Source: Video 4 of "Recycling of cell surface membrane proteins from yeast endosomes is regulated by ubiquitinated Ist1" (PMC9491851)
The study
The authors use live imaging and genetics in budding yeast (Saccharomyces cerevisiae) to study how surface membrane proteins travel through internal compartments.

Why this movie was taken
It follows the methionine transporter Mup1 during and after brief exposure to its substrate. Wild-type cells co-express Mup1-GFP (green) and Vps4-mCherry (magenta), an endosome marker. Panels, left to right: Mup1, Vps4, merge. Airyscan confocal time-lapse at room temperature. The matching figure describes a 30 s pulse of 20 µg/ml methionine, then a chase in methionine-free medium, imaged every 30–60 s; the exact interval here is uncertain. A 'Methionine' label is printed below the merge; the clock reads 58.0 min in the last frame and is absent from the first. No scale bar is visible.

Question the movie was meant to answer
Where is Mup1 over time after a methionine pulse, and how does its position relate to Vps4-marked compartments?

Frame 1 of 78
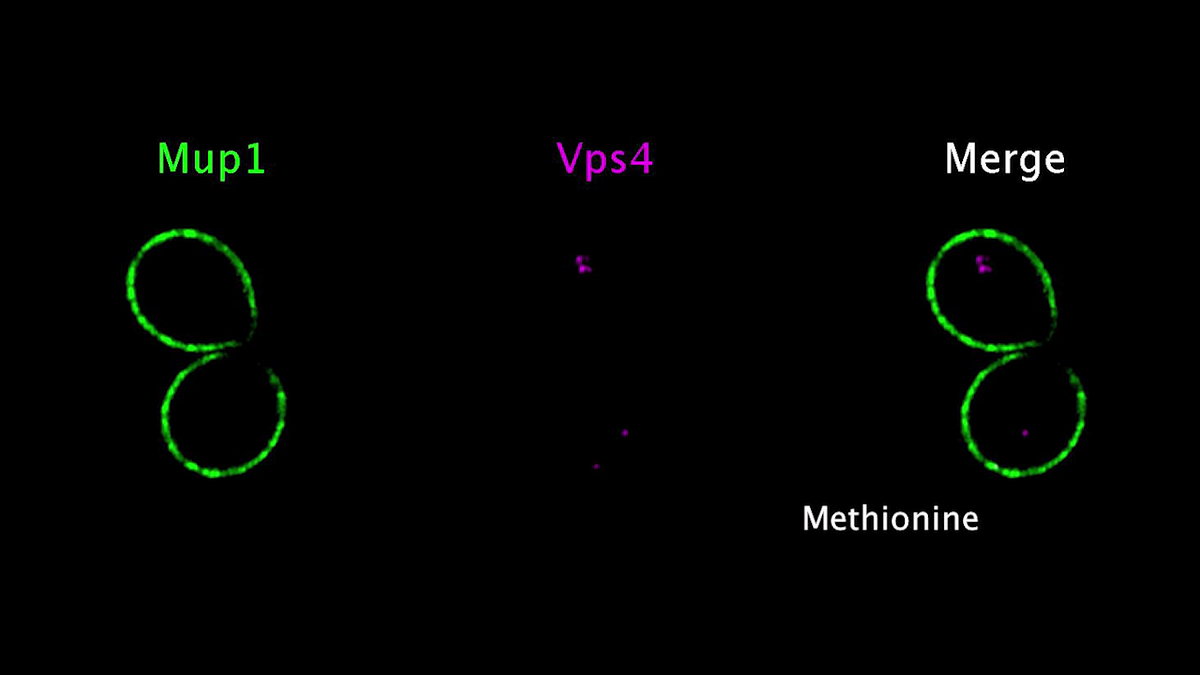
These two abutting budding yeast cells, of similar size and probably relatives that have already divided, since each keeps its own membrane along most of the contact, hold essentially all their detectable Mup1 at the plasma membrane, ready to import methionine. Mup1-GFP outlines each cell with little visible signal inside, so if methionine has already arrived, as the label suggests, it has not yet caused visible internalisation. The transporter is uneven along the membrane; other work shows Mup1 concentrating in eisosome-associated domains when methionine is absent (PMC6603244), which could explain the denser stretches. It thins out near the cell-cell junction, perhaps because newly built membrane there holds little Mup1, or because of the optical plane.

Vps4 is the AAA-ATPase that disassembles ESCRT-III as endosomes package cargo into internal vesicles. It marks a small cluster in one cell and two puncta in the other. Most lie apart from Mup1; one touches the rim, where overlap may be only proximity.

From other work, methionine transport changes Mup1's shape, allowing Art1 to recruit the ubiquitin ligase Rsp5. Ubiquitinated Mup1 is then endocytosed, and ESCRTs sort it for degradation in the vacuole, unless deubiquitination and recycling return it to the surface. A brief pulse tests which route internalised Mup1 takes, and whether it passes through Vps4 endosomes.

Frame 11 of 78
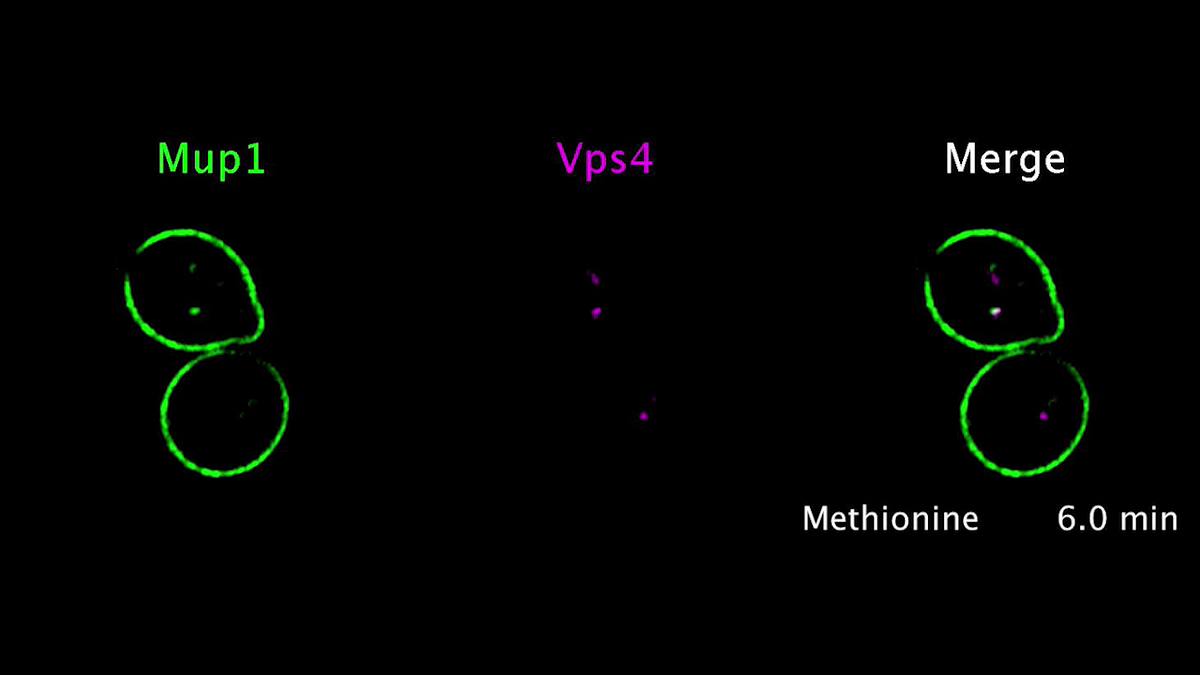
Mup1 has begun to enter the cells, but most of it is still at the surface. By 2 min after the clock starts, the upper cell holds faint internal Mup1 puncta, two coinciding with Vps4. At 4 min, weak Mup1 spots lie near its membrane, apart from Vps4, and by 6 min a brighter punctum largely overlaps Vps4 while another only abuts it. The lower cell has just a faint, thread-like signal beside its Vps4 spot.

This fits substrate-triggered ubiquitination and endocytosis delivering some Mup1 quickly to endosomes. Spots without Vps4 could be endocytic vesicles, earlier compartments or recycling carriers. Overlap does not show that ESCRTs have committed Mup1 to degradation, and since puncta move through the optical plane, individual ones cannot be followed.

The surface Mup1 also looks more even, as expected if methionine moves it out of eisosome domains (PMC6603244). But the change is already complete at 0 min and comes with a brighter, sharper rim, so refocusing is an equally good explanation. The upper cell's rim now continues past the junction, making the optical plane the likelier reason for its earlier gap there.

On its far side, the upper cell's rim is now interrupted from 0 min onward by a gap about a fifth of the cell's width, with faint Mup1 specks just outside it at 0 and 2 min. A bud neck entering the plane is the likeliest cause, which would make this cell a budding mother.

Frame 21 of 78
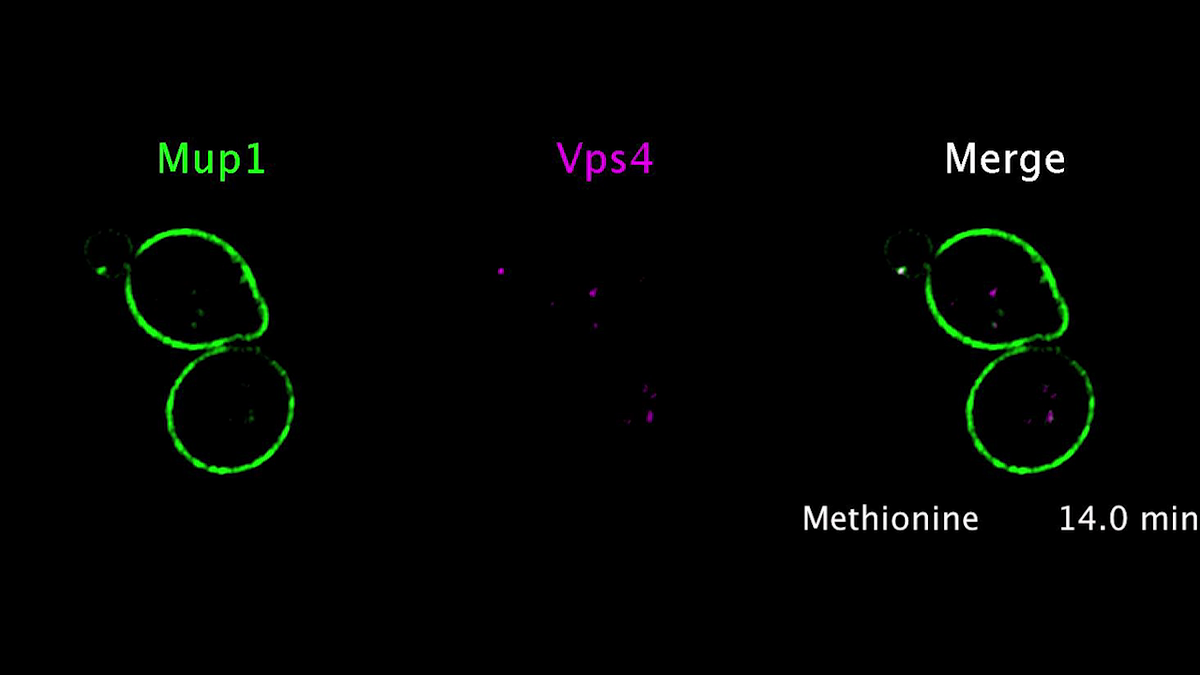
The upper cell passes internalised Mup1 through a peak that has faded by 14 min, while most of the transporter stays at its surface. At 8-10 min it holds its brightest internal Mup1 clusters, several abutting or partly overlapping Vps4; by 14 min only weak spots remain inside, plus small inward nubs of Mup1 on one flank of the rim. Recycling, sorting into the vacuole or movement out of the plane could each explain this. No diffuse vacuolar GFP is visible, so massive degradation is not evident, though the display sets the cell interior to black and would hide a faint haze. In the lower cell, weak Mup1 repeatedly coincides with an elongated Vps4 structure, most strongly at 12 min, showing smaller-scale delivery to endosomes.

The upper cell also has a bud: a few Mup1 specks lie beyond the gap in its rim at 8-12 min, and by 14 min a faint ring stands directly over that gap, through growth, refocusing or both. The gap is therefore the bud neck, open from mother to bud, and this cell is partway through a division cycle. The bud's membrane carries little Mup1, but one bright punctum overlaps Vps4. It could be an inherited endosome or one fed by local endocytosis, which other work shows is concentrated in small buds.

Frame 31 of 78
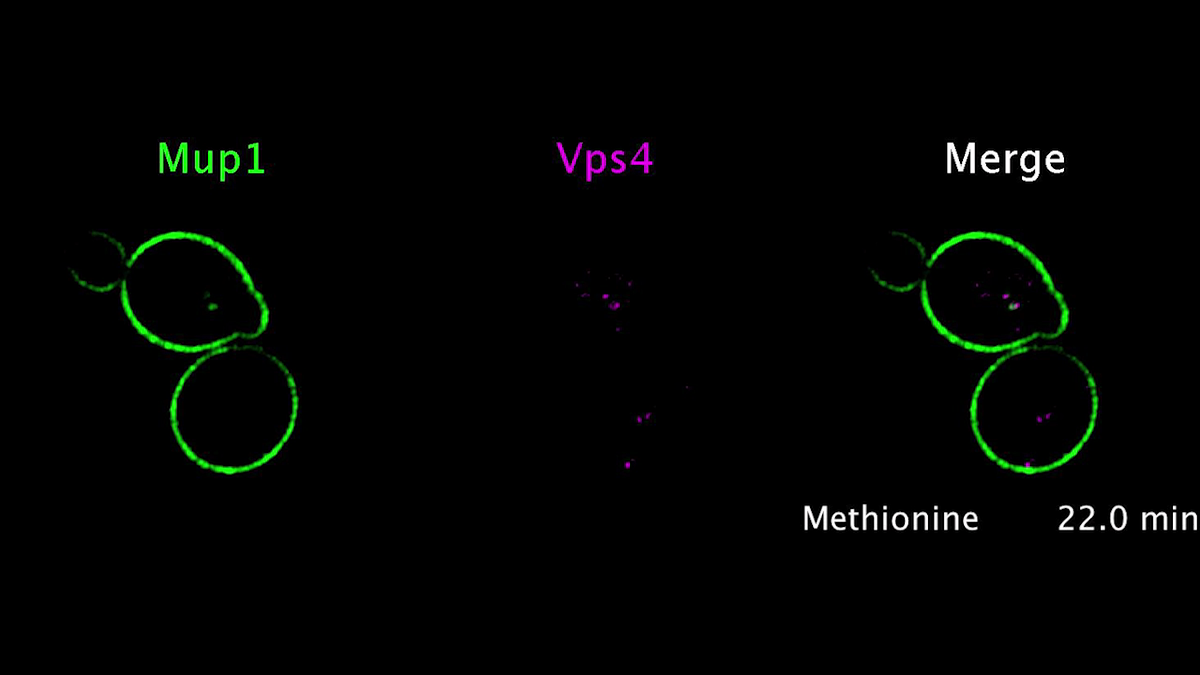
The upper cell still has Mup1 passing through its endosomes, while the lower cell's have lost detectable Mup1. In the lower cell, weak Mup1 overlaps Vps4 at 16 min, fades by 18 and is undetectable at 20-22, though Vps4 puncta remain. In the upper cell, Mup1 keeps abutting or partly overlapping Vps4, ending in a partly overlapping punctum at 22 min. A bright Mup1 patch with some Vps4 also sits against its membrane at 16-18 min, on the flank that bore small nubs at 14, and is gone by 20. It is probably an endosome lying under the surface that then moved or emptied.

Endosomal Mup1 could be lost by recycling or vacuolar sorting. The strong surface pool and lack of visible vacuolar GFP are compatible with recycling, but a small degraded amount could go undetected.

The bud and its mother are joined by an open neck, where the mother's rim turns outward to meet the bud's, clearest at 16-18 min. The bud widens by almost a fifth between 14 and 22 min while the mother's outline keeps its size, which favours growth over a shift of focus. Its rim brightens too, so its membrane is probably gaining Mup1 from newly made or recycled transporter. Its bright punctum is gone by 16 min, too quickly to tell clearance from movement.

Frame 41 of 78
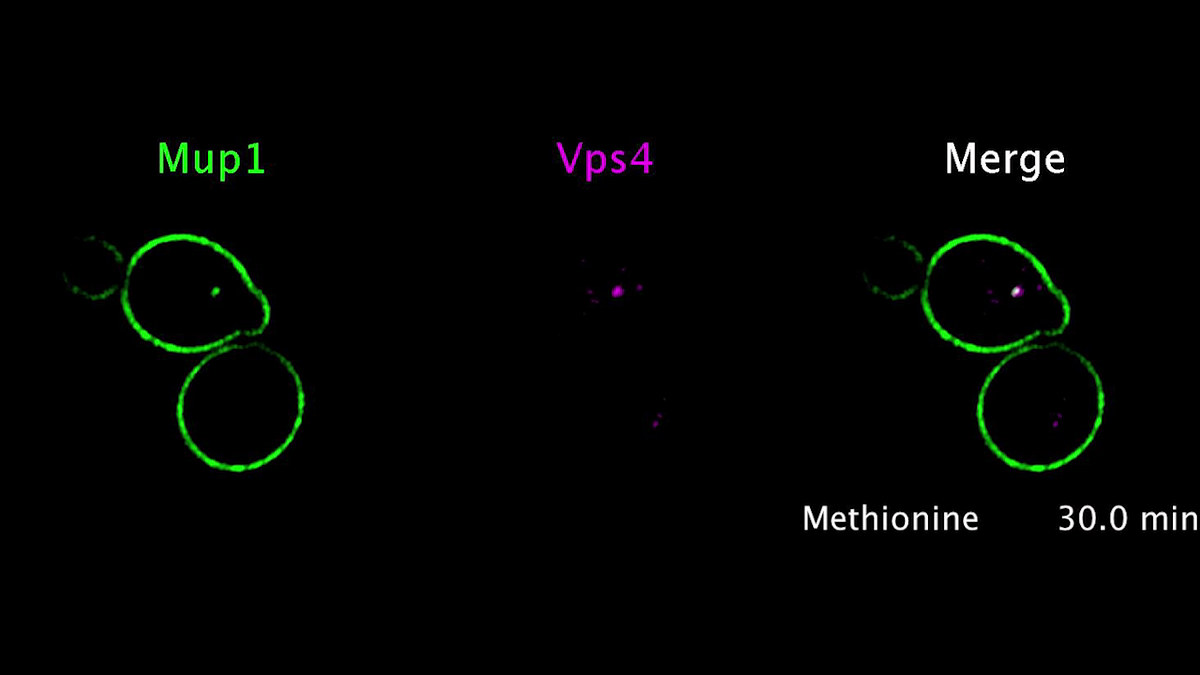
The upper cell still has Mup1 in Vps4-marked endosomes half an hour in, while the lower cell's Vps4 puncta stay free of detectable Mup1. In the upper cell, weak Mup1 spots abut or partly overlap several Vps4 structures at 24 min. By 26-28 min some Vps4 clusters carry almost none, and at 30 min one compact, bright punctum overlaps strongly with Vps4. Endosomes may be fusing or clustering to concentrate the remaining cargo, or a loaded one may simply have entered the optical plane. Either way, internal Mup1 has not steadily declined in this cell.

Surface Mup1 remains strong and no diffuse vacuolar GFP appears, so wholesale degradation is not evident. Recycling remains possible, but no carrier is seen returning to the membrane.

The bud is now about half as wide as its mother, a quarter wider than at 14 min, but its rim is fainter and patchier. This weakens my earlier suggestion of steady Mup1 gain there; dilution by new membrane, or focus, could explain the dimming. The neck also closes from view: the mother's rim is still open toward the bud at 26 min, but a thin line of Mup1 spans most of the gap by 30. That could be membrane sealing at cytokinesis, or the neck sliding out of the optical plane; without a septin or contractile-ring marker the two look alike.

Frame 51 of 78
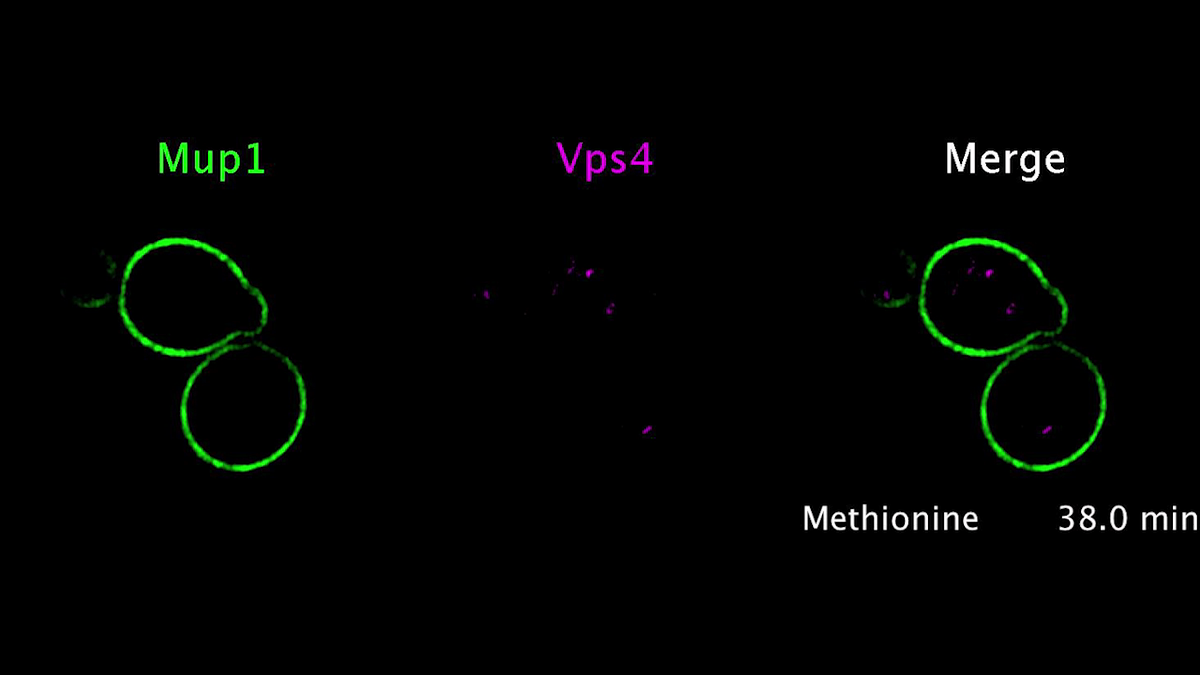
The upper mother cell has now largely cleared detectable Mup1 from its visible endosomes, as the lower cell did earlier. The bright Mup1 punctum that overlapped Vps4 at 30 min is gone by 32 min, and every later time point to 38 min shows Vps4 puncta with essentially no Mup1. That particular punctum could have left the optical plane, but the repeated absence from several in-plane endosomes favours real loss of cargo, with little new Mup1 arriving. This fits endocytosis subsiding after a short pulse.

Vps4 persists without visible Mup1, as expected if ESCRTs keep handling other cargo. The strong surface pool and dark interior remain compatible with recycling, though a small amount sorted into the vacuole could go unseen.

The bud is the exception: Vps4 puncta enter view there, with a trace of Mup1 at 32 min and partial overlap with a Mup1 patch near its rim at 36 min, probably an endosome close to the membrane. Its rim stays faint and broken, so no net gain of Mup1 is evident. By 34-36 min the mother's rim runs unbroken past the bud, so cytoplasm is no longer visibly shared: either the two have separated or their neck lies out of plane.

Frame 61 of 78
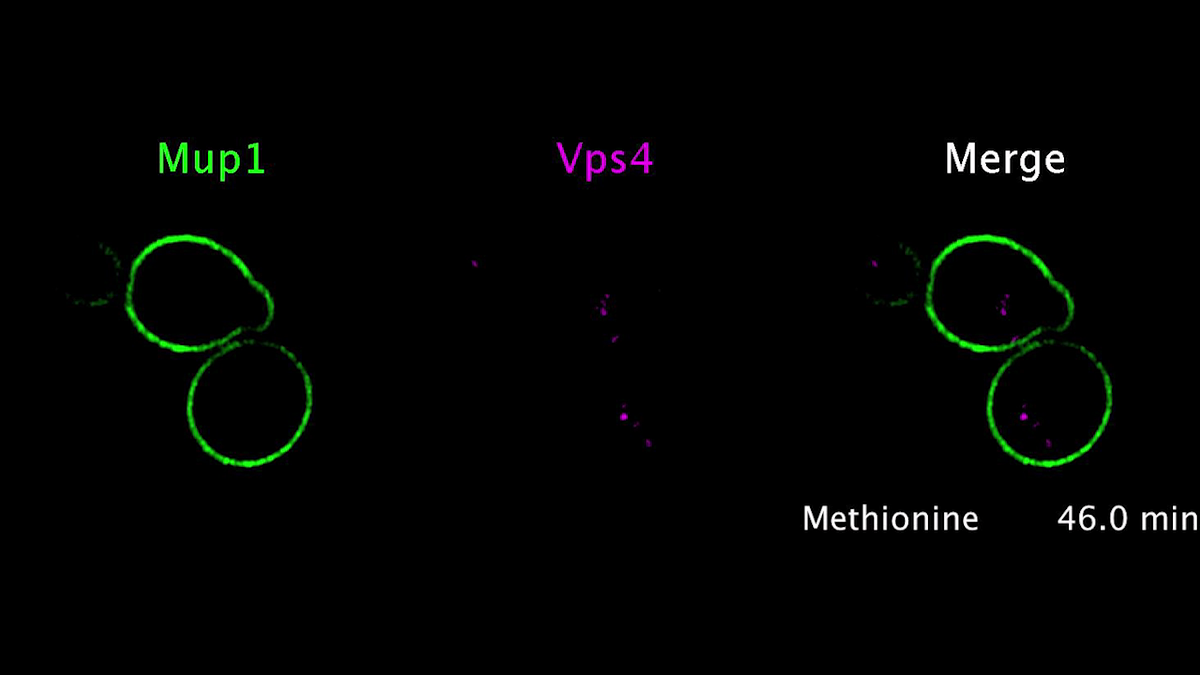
Both cells have settled into a state where nearly all detectable Mup1 is at the surface and their endosomes carry almost none. The only exception from 38 to 46 min is a trace at 40 min, when a very faint Mup1 spot shows in the lower cell. Clearance has therefore lasted, as expected if methionine has gone and Art1-Rsp5 no longer drives much Mup1 inward. The upper cell's in-plane Vps4 nearly disappears at 44 min, so that time point says little, but its clusters return at 46 min still without clear Mup1.

Vps4 structures regroup within 2 min: the lower cell's form a bright cluster at 44 min and separate again by 46. Endosomes probably move and cluster, or cross the optical plane, while ESCRTs handle other cargo.

The rim stays dominant but is about a fifth dimmer in both cells than at 14 min, through bleaching, focus, dilution by growth or slow loss. The surface therefore shows no visible gain to match the clearing of endosomes, which is unsurprising given how small the internal pool was, and recycling remains possible without proof. The bud's Vps4 puncta show no clear Mup1, and its rim remains faint and broken, so it has not visibly gained transporter.

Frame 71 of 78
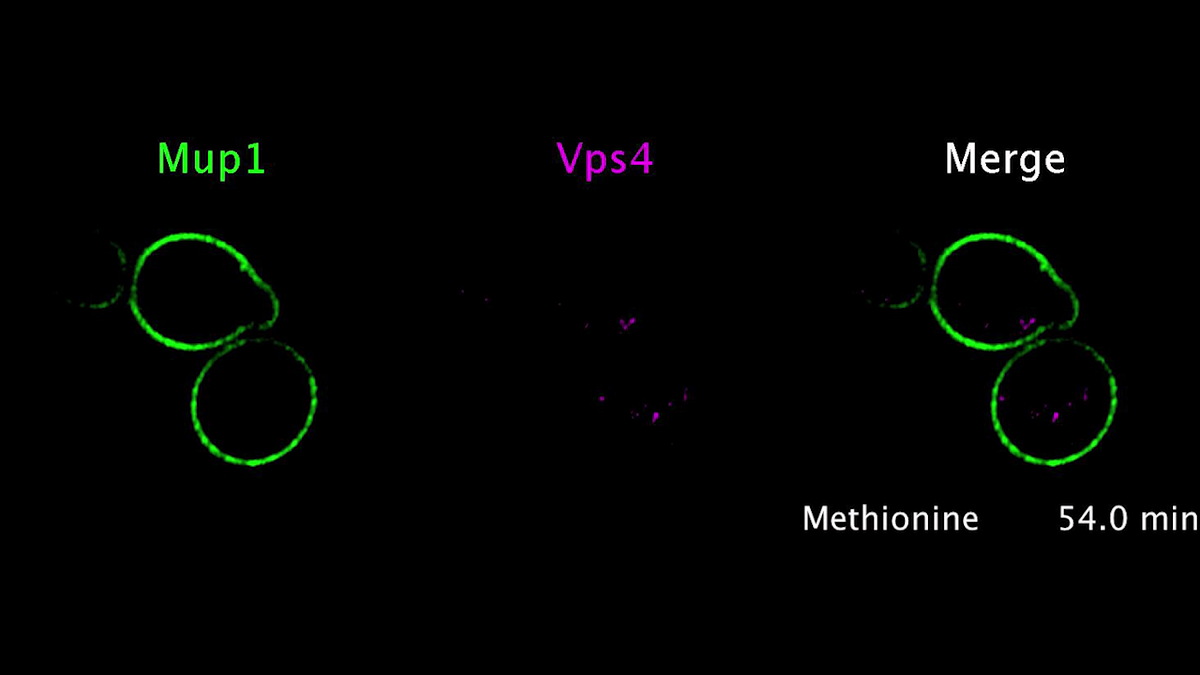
The cells keep nearly all their detectable Mup1 at the surface, but the upper cell now gathers some into one new patch. At 52 min the Mup1 bulges inward from the flank of the rim, with a faint Vps4 spot just inside, and at 54 min the patch is still there without clear Vps4. A Vps4 punctum already lay just under this flank at 48 min, and a fainter one nearby at 50, before any Mup1 patch showed; the same flank bore the earlier patch at 16-18 min. Single endocytic events in yeast usually finish within about a minute, so a Mup1-bearing endosome held under the membrane is perhaps likeliest, with a stable furrow such as an eisosome as an alternative. The frames cannot show whether Mup1 is entering or returning.

Elsewhere endosomes stay free of visible Mup1. The lower cell's Vps4 structures cluster at 48-50 min and spread out by 54, so ESCRT-bearing compartments remain dynamic without this cargo.

The bud and the upper cell still face each other across two separate membranes with no neck in view. The neck seen open until 26 min shows that it formed as this cell's bud; it has since detached, or stays joined above or below the plane.

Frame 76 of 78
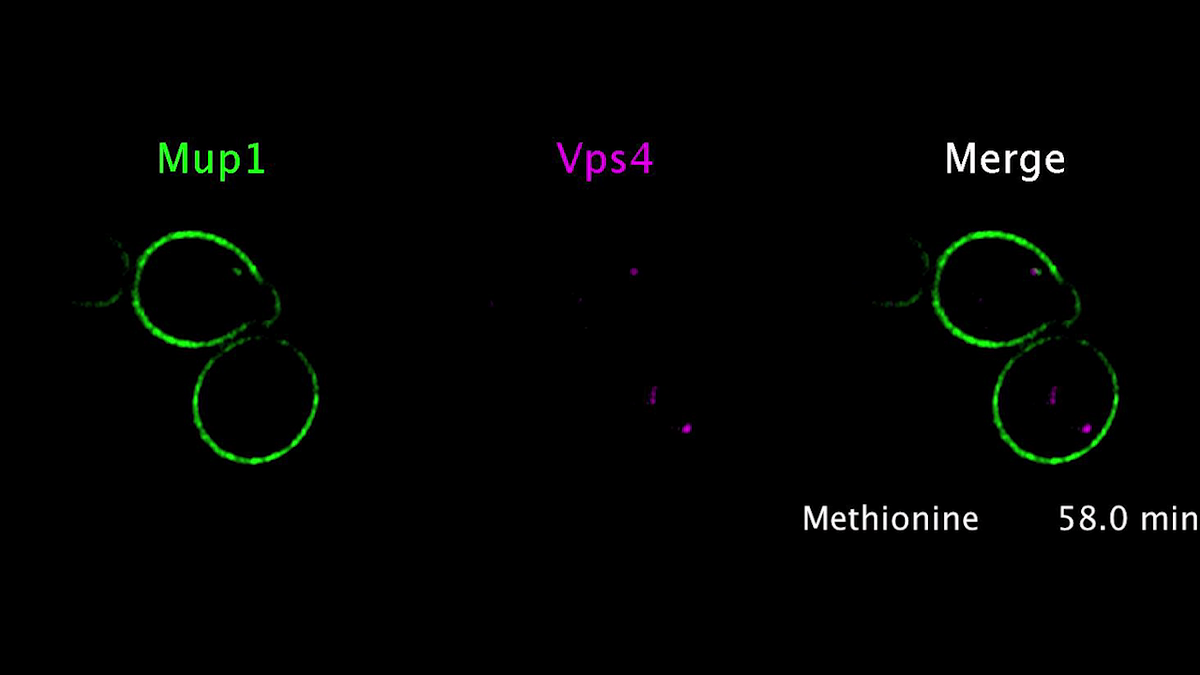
The upper cell has a little Mup1 back in an endosome, possibly supplied from its surface patch. The patch persists at 56 min, with a Vps4 punctum set deeper in the cell. By 58 min the patch is gone and a small Mup1 spot lies just inside that flank, abutting and partly overlapping Vps4. The patch may have been drawn inward and delivered to the endosome, or may itself have been an endosome that moved off the membrane, but with 2 min steps it could equally have left the plane while an unrelated endosome entered. Its loss makes a stable eisosome less likely. Low-level constitutive turnover could produce this without methionine. The lower cell's Vps4 structures regroup, still without clear Mup1, and the surface pool remains dominant, so net clearance stands.

The upper cell's blunt outgrowth beside the lower cell is open to its cytoplasm through a broad base and does not visibly lengthen now. It is probably not a second bud, since this cell already bears one at its opposite side and yeast normally make one at a time. Its rim has dimmed to about a third of its brightness at 8-18 min and is gapped, and the lower cell's rim alongside is dim too, so a tilt of this region out of the plane may explain much of it.

